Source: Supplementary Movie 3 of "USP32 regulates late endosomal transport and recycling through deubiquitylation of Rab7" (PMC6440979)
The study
The authors deplete deubiquitylating enzymes (enzymes that remove ubiquitin from proteins), chiefly USP32, from cultured human cells by siRNA and examine the endosomal system.

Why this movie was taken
It is the control for matching movies of cells depleted of USP32 or USP8. Live MelJuSo human melanoma cells, treated with control siRNA (siCtrl), stably express TGN46-GFP (green), which marks the trans-Golgi network (TGN), and are labelled with Lysotracker DeepRed (magenta), which marks acidic compartments. Single panel of several cells, by confocal microscopy. White dashed lines drawn by the authors mark cell boundaries and nuclei as they were at t=0; they do not follow later movement. One frame every 5 s, 150 frames, so about 12 min if every frame is one time point; no clock is printed. Scale bar 10 µm.

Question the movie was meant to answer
In control cells, where are the TGN and the acidic compartments, how do they move, and how do they relate to each other over time?

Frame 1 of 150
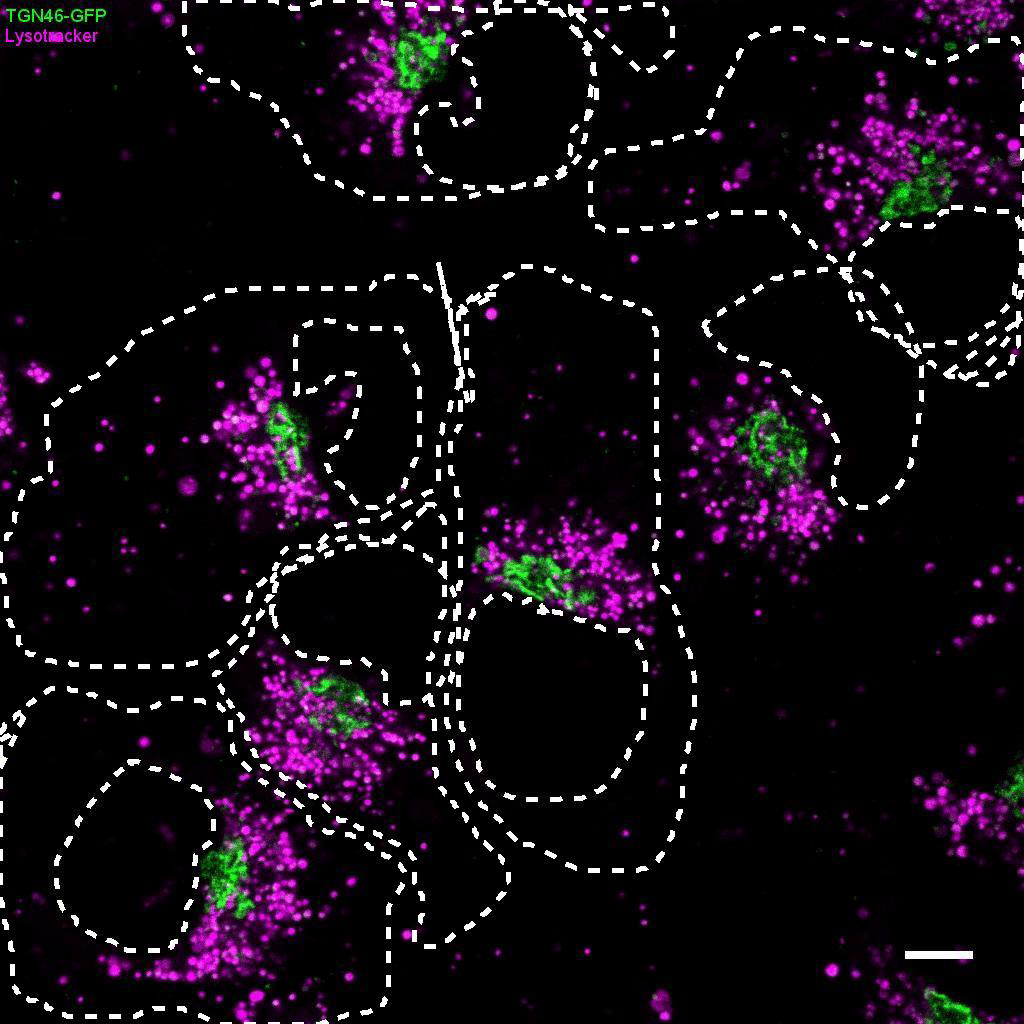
In each of these melanoma cells, sorting and degradation are packed together beside the nucleus. The trans-Golgi network (TGN) packages newly made proteins, including lysosomal enzymes, for dispatch and takes back receptors retrieved from endosomes. TGN46 itself cycles between TGN and cell surface, so its steady location depends on that retrieval. Lysotracker, a weak base trapped by protonation, reports compartments acidified by the V-ATPase, mainly late endosomes and lysosomes. From other work, dynein draws both organelles toward the microtubule-organizing centre, kinesins carry vesicles outward, and ubiquitin signals help control endosome positioning and cargo sorting. Depleting USP32 or USP8 could disturb that control; this control sets the baseline.

At the start, TGN46 marks one compact, reticular TGN per cell, usually against one side or in a bay of the nucleus. Dozens of round acidic vesicles crowd around it in a juxtanuclear cloud, often biased to its cytoplasmic side, while only scattered ones occupy the periphery. The two markers interdigitate but overlap little, so most TGN46 sits outside strongly acidic compartments; the few pale spots could be vesicles lying above or below TGN membrane. The central clustering probably reflects a shared microtubule hub, though microtubules are not labelled, and one frame cannot show which vesicles move.

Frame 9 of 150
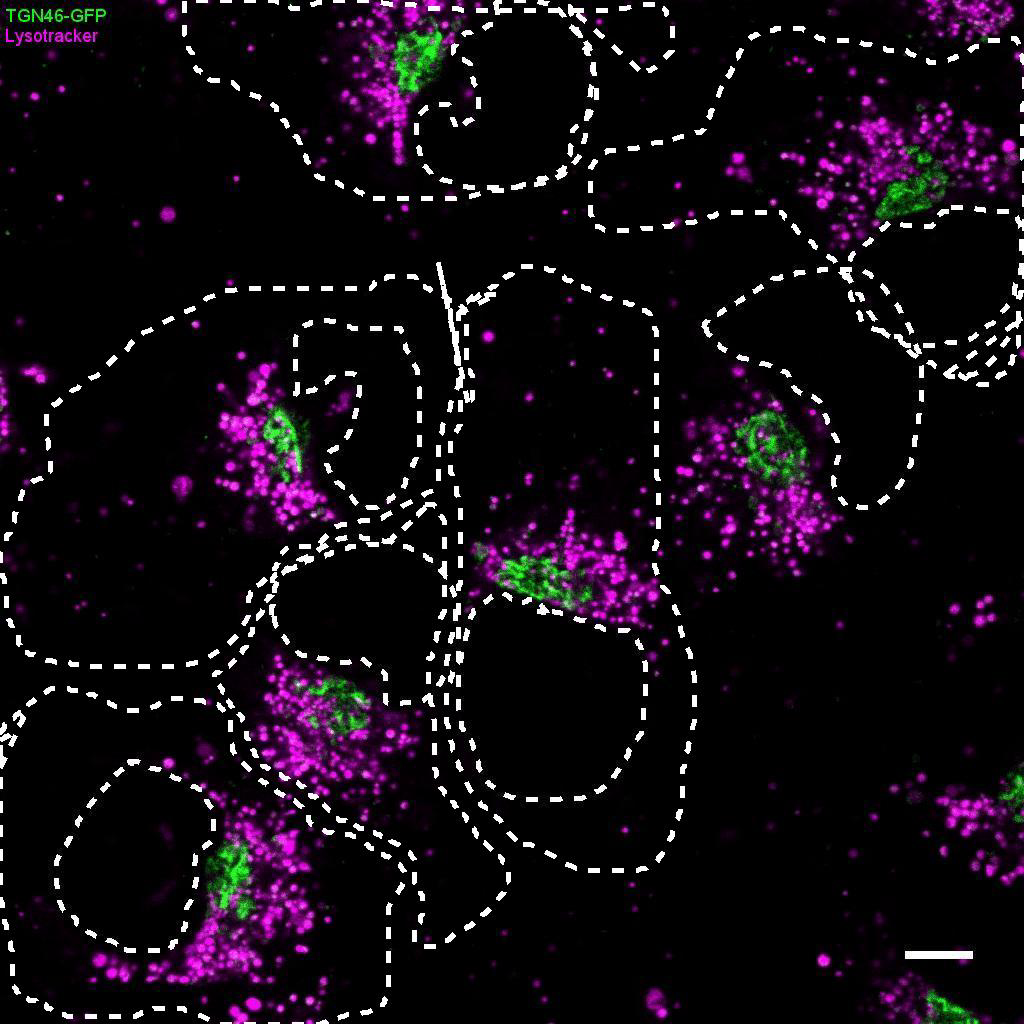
Over these 40 s, each cell holds its sorting centre in place while acidic vesicles rearrange around it. The TGN46 network keeps its position beside the nucleus and its overall outline, with only fine remodelling, and the perinuclear vesicle cloud persists although its members shift.

The scattered peripheral vesicles are more changeable: in the large cell on the left, several present at the start are gone from their places, through transport or by leaving the thin optical section. In the central cell, one large vesicle runs about 3 µm toward its cloud within the first 10 s and then parks for the rest of the interval, an early sign that vesicles switch between running and holding still. Fast runs could carry a small vesicle several micrometres between 5 s frames, so identities are often uncertain.

Over the last 15 s, vesicles in the central cell line up into a short file projecting from the cloud away from the nucleus, probably along a microtubule. In these same MelJuSo cells, the ER-anchored ubiquitin ligase RNF26 retains vesicles in such clouds [PMC4930482], which could explain a stable cloud beside a mobile periphery.

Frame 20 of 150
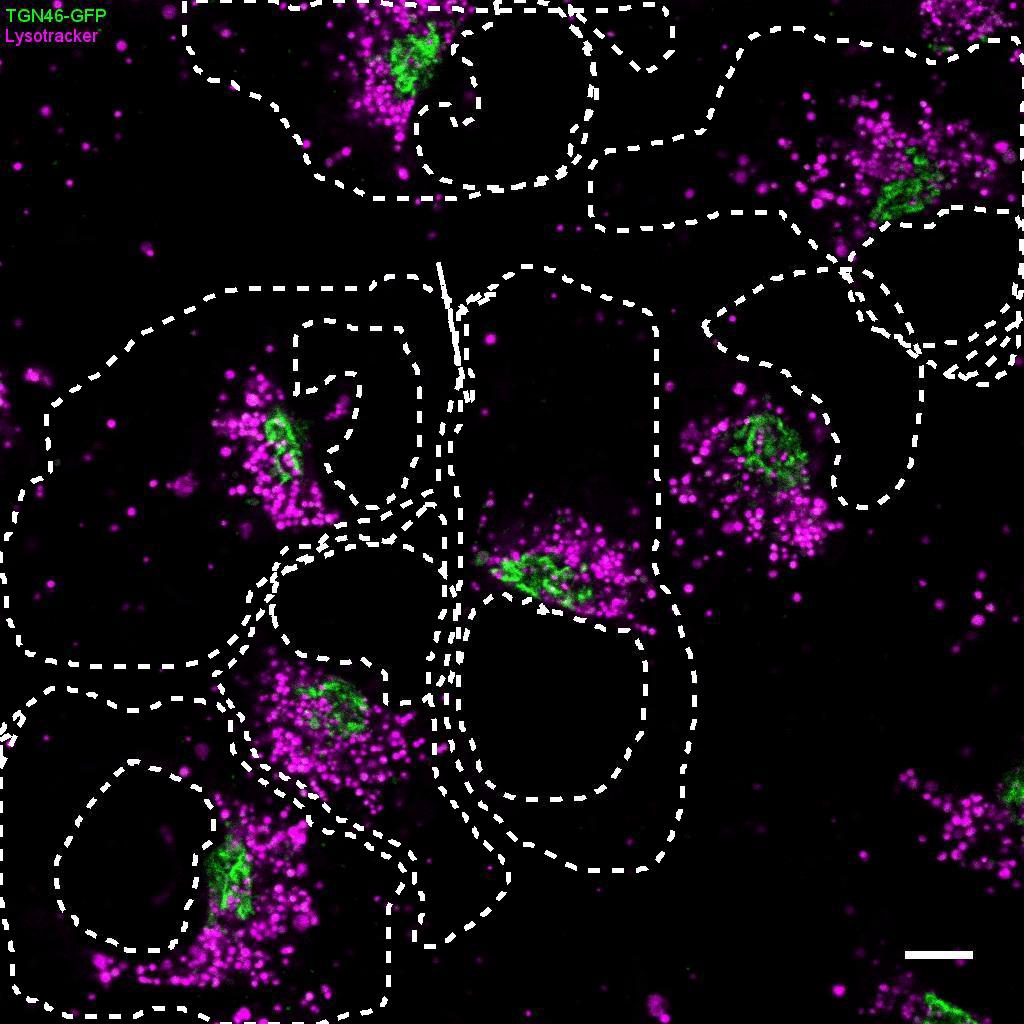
The acidic vesicles keep exchanging between transport and the clustered state, while the TGN stays put. The file in the central cell was very short-lived: within 5 s it collapses into a small clump at the cloud edge, and by now that edge is more rounded. The cytoplasm beyond it also holds fewer vesicles, though one large vesicle far from the cloud has barely moved. Inward dynein-driven runs could explain this, but so could vesicles leaving the optical section. In the top cell, a similar tail beside the nucleus lasts longer and then shortens late in the interval. Such files probably mark microtubule tracks that several vesicles use briefly.

The large left cell shows the opposite trend, with several bright vesicles now in its periphery, so there is no coordinated inward collapse.

TGN46 strands are subtly rearranged, but each network remains compact and largely distinct from acidic vesicles. Nothing here shows fusion or cargo transfer between them, despite their close packing.

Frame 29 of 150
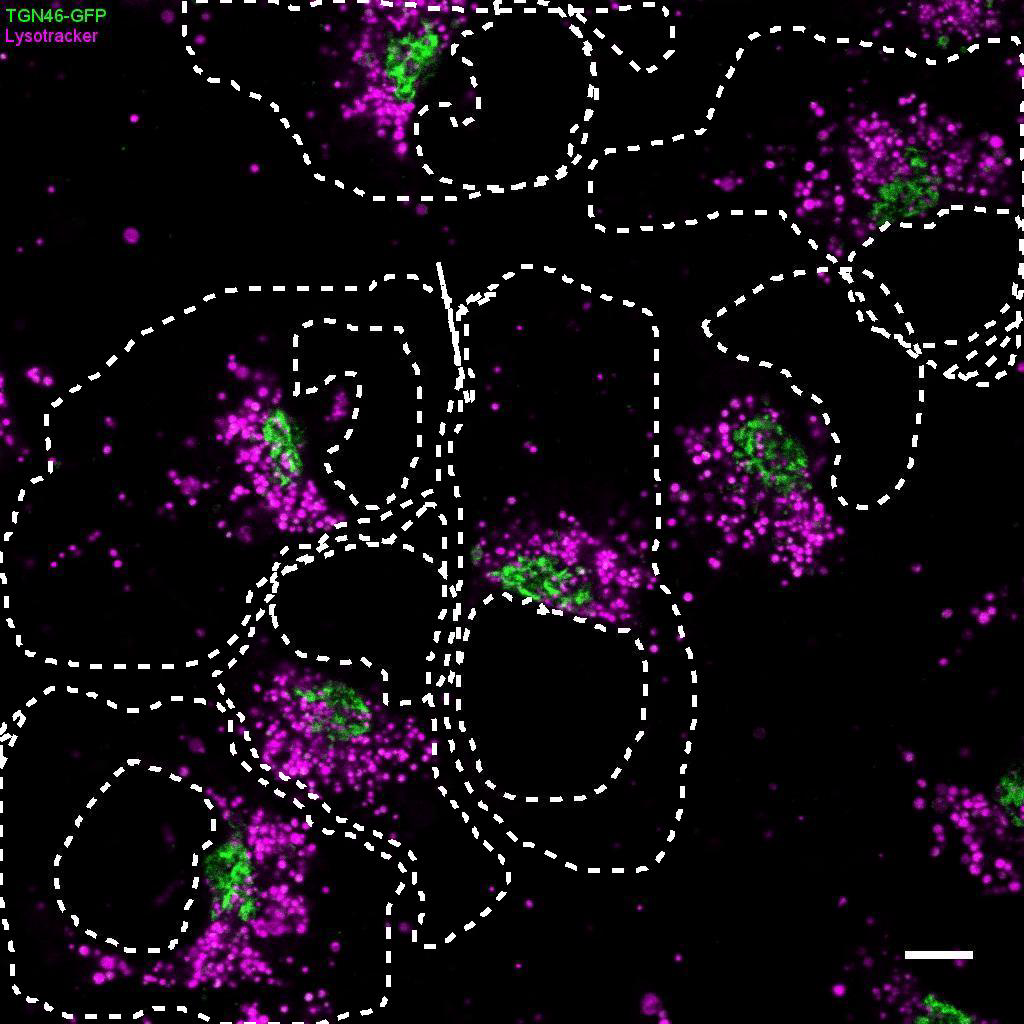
The central cell now sends acidic vesicles back into cytoplasm that had largely emptied, so the earlier thinning was one phase of ongoing exchange. The large vesicle far from the cloud keeps its station for the first 15 s, then leaves it within the next 10 s, either along a track or out of the optical section. Small vesicles become more numerous in that same cytoplasm and differ in position from frame to frame. Such long pauses broken by sudden departure fit vesicles that are tethered, or held by opposing dynein and kinesin until one engages alone; with purified motors, opposing pairs on a vesicle produce pauses, runs and reversals [PMC10662051]. Motors are not labelled here.

The large left cell also reshuffles its periphery: earlier vesicles have gone and a small group now lies far from the nucleus. In every cell the perinuclear cloud persists.

Each TGN46 network stays beside its nucleus, shifting by no more than about 1-2 µm since the start. In the cell right of centre, acidic vesicles border the network and sit in its mesh as discrete spots, supporting close apposition rather than mixing.

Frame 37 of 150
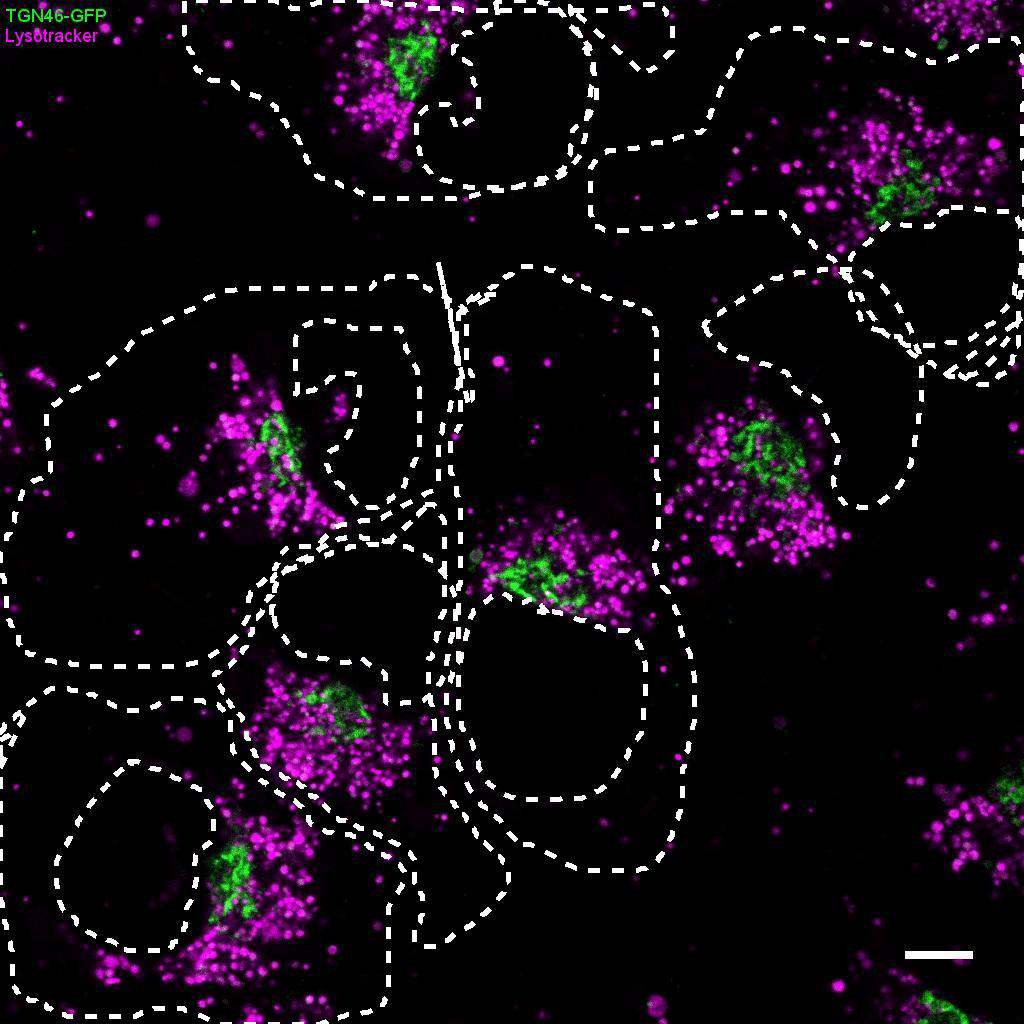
The acidic compartments keep trading between cloud and periphery over these 40 s, with no shared direction, while each TGN stays in place. The lower middle cell loses vesicles from one flank of its cloud, leaving a rounder edge there. In the central cell, a large acidic vesicle comes into view far from the cloud late in the interval, so that region is still being supplied by transport or by vesicles entering the optical section. The large left cell's distant group has dispersed, and other vesicles now lie nearer its cloud. Opposing motors would explain such uncoordinated exchange.

One structure at the edge of the central cell's cloud bears on mixing. A dim, rounded body carrying both TGN46-GFP and Lysotracker signal holds its position throughout, as it has since the first frame, and a fainter one appears nearby. These could be endolysosomes receiving TGN46, which would qualify the earlier picture of near-complete separation, but broad autofluorescence from pigment or lipofuscin would look the same. They are few beside otherwise distinct compartments.

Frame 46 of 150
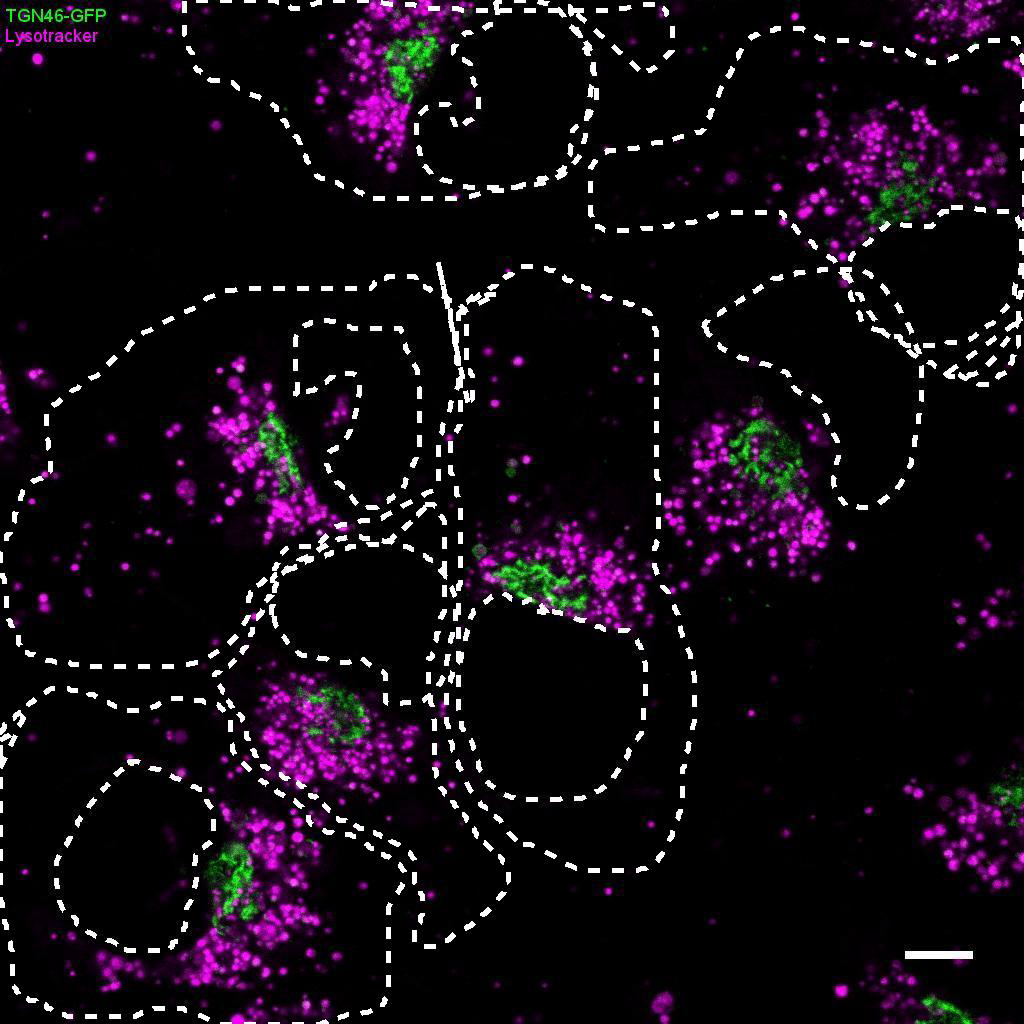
The central cell shows both a fast inward run and TGN46 away from the Golgi. An acidic vesicle far from the cloud, if it is the same one, covers about 7 µm toward the cloud between two frames, at least 1.4 µm/s, then parks for the rest of the interval. That speed fits dynein on a microtubule. As it stops, a dim, rounded TGN46-GFP body appears beside it, roughly 15 µm from the TGN, with a paler body carrying both signals next to it. A minor pool of this cycling protein is thus visible outside the network. Arrival from outside the optical section is as likely as a run from the TGN, and proximity does not show fusion.

The long-lived dual-labelled body at the cloud edge barely moves, and similar faint bodies border clouds in neighbouring cells. They could be endosomes carrying TGN46, or endolysosomes in which acid dims the GFP; autofluorescence still cannot be excluded.

The central cell's large distant acidic vesicle pauses for about 25 s, then hops roughly 2.5 µm sideways, returns, and hops out again, fitting intermittent tethering or motor opposition. The large left cell repopulates its far periphery, while all main TGNs and clouds hold position.

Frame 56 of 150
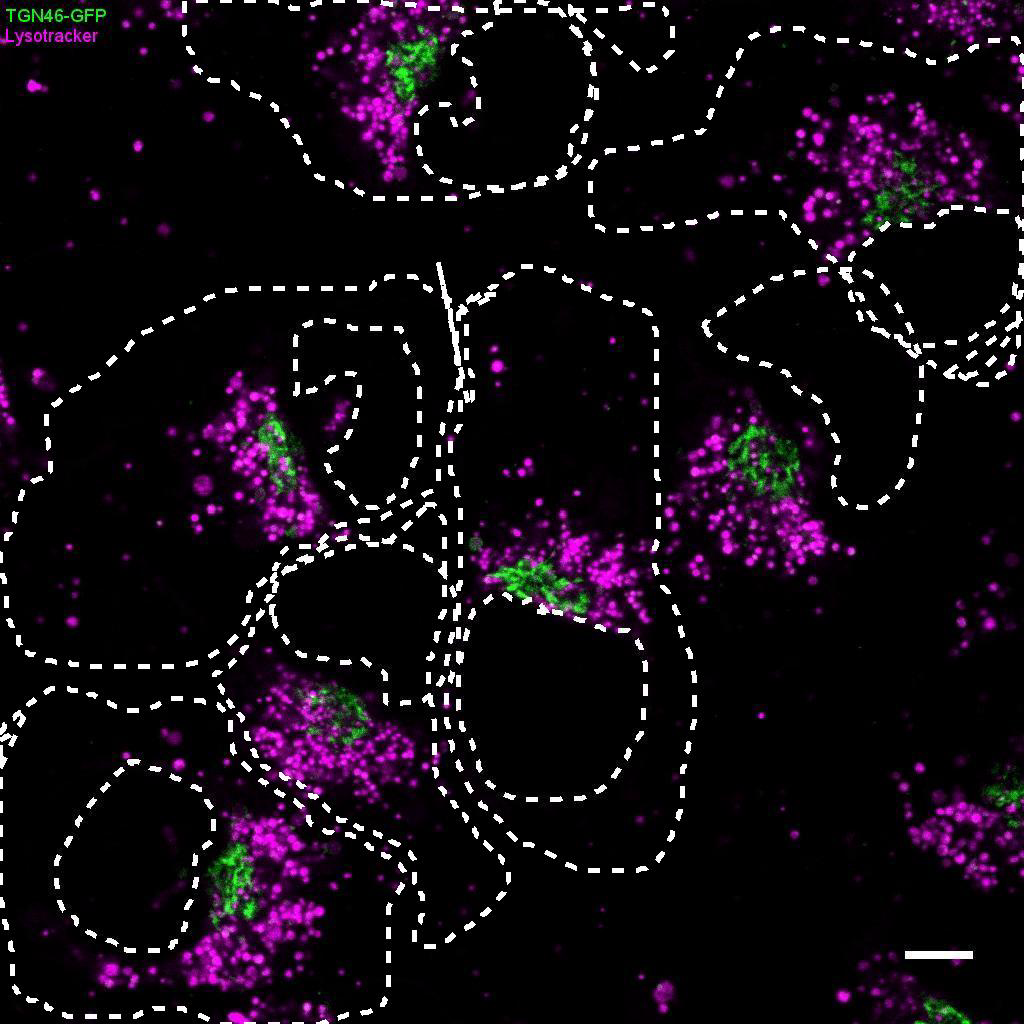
The large left cell thins its periphery again while its perinuclear cloud persists. Several scattered acidic vesicles are gone from their places within about the first 25 s, and only a handful remain beyond the cloud. Inward transport could explain the loss, as could departure from the optical section. A large, dim acidic vesicle near that cloud creeps roughly 2.5 µm toward it over the interval, while small vesicles change place from frame to frame. Size may contribute, since enlarging lysosomes slows their diffusion, but it does not slow their motor-driven runs [PMC3908945], so slow progress here suggests tethering or few engaged motors.

The central cell's peripheral TGN46-GFP body disappears within about 10 s, while the acidic vesicle that stopped beside it stays and gathers close neighbours. Transport, focus, or acid quenching of GFP after delivery would all fit, and no fusion is resolved. The dual-labelled body at its cloud edge remains, and a similar mottled body stays beside the left cell's TGN, so part of this extra-Golgi pool is long-lived and part is visible only briefly. The main TGN networks stay compact beside their nuclei.

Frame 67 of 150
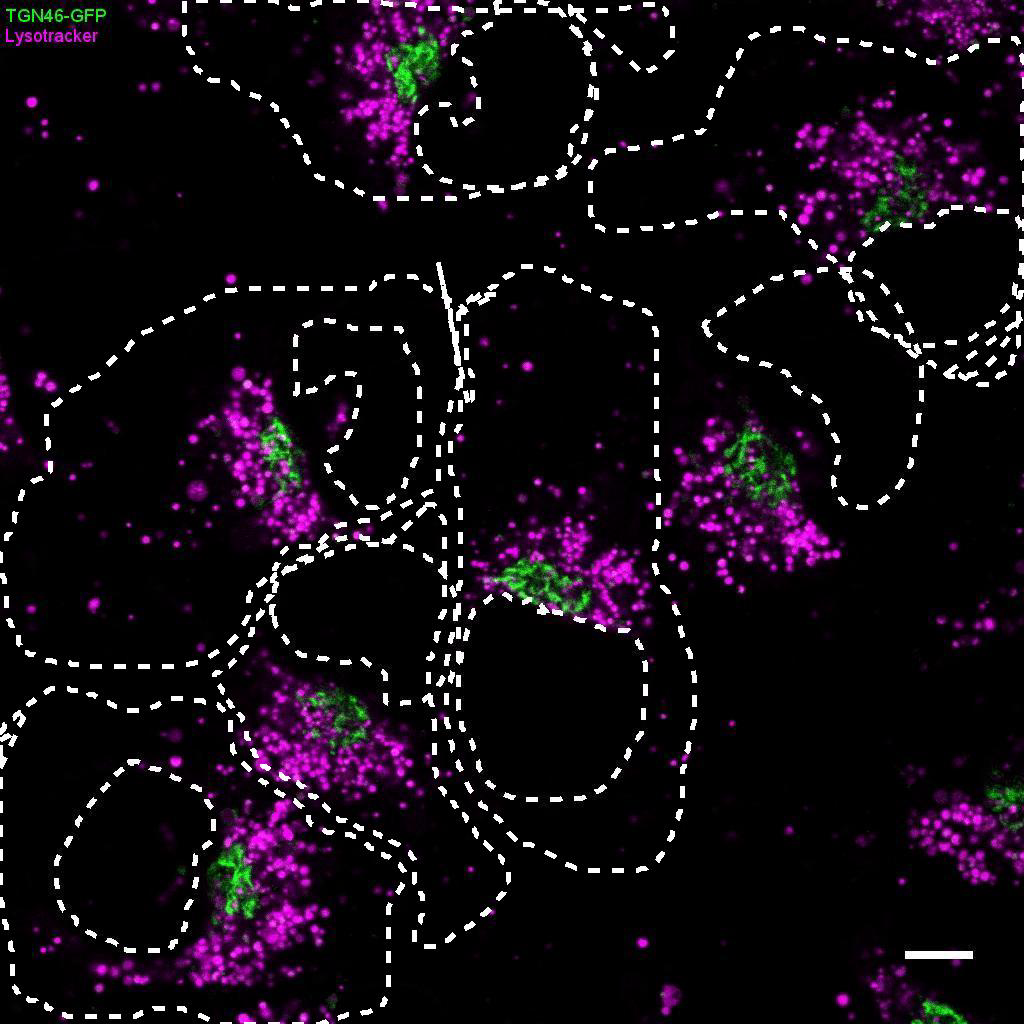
The long-stationary body carrying both TGN46-GFP and Lysotracker signal in the central cell now breaks free. It sits at the cloud edge for about 35 s of this interval, then moves nearly 4 µm away from the nucleus within about 10 s and is no longer visible 10 s later. Such a hold, then a sudden run, matches the pause-and-depart behaviour of the acidic vesicles, so this is probably a tethered late endosome or lysosome released to a motor, with kinesin plausible given the direction. Its loss probably means it left the optical section or kept travelling. Mobility does not exclude autofluorescence, since pigment-laden lysosomes move too.

The same cell's large distant acidic vesicle stays within about 1.5 µm for 50 s, then hops roughly 4 µm sideways in the last 5 s. The large left cell again has scattered vesicles in its periphery. Its large, dim vesicle shifts only about 1 µm, without continuing toward the cloud, so the earlier inward creep was not sustained.

All TGN networks remain beside their nuclei. In the cell right of centre, TGN and cloud have slid together by about 3 µm since the start, and a short row of acidic vesicles keeps its place in a gap of the TGN mesh, so some appositions last for minutes.

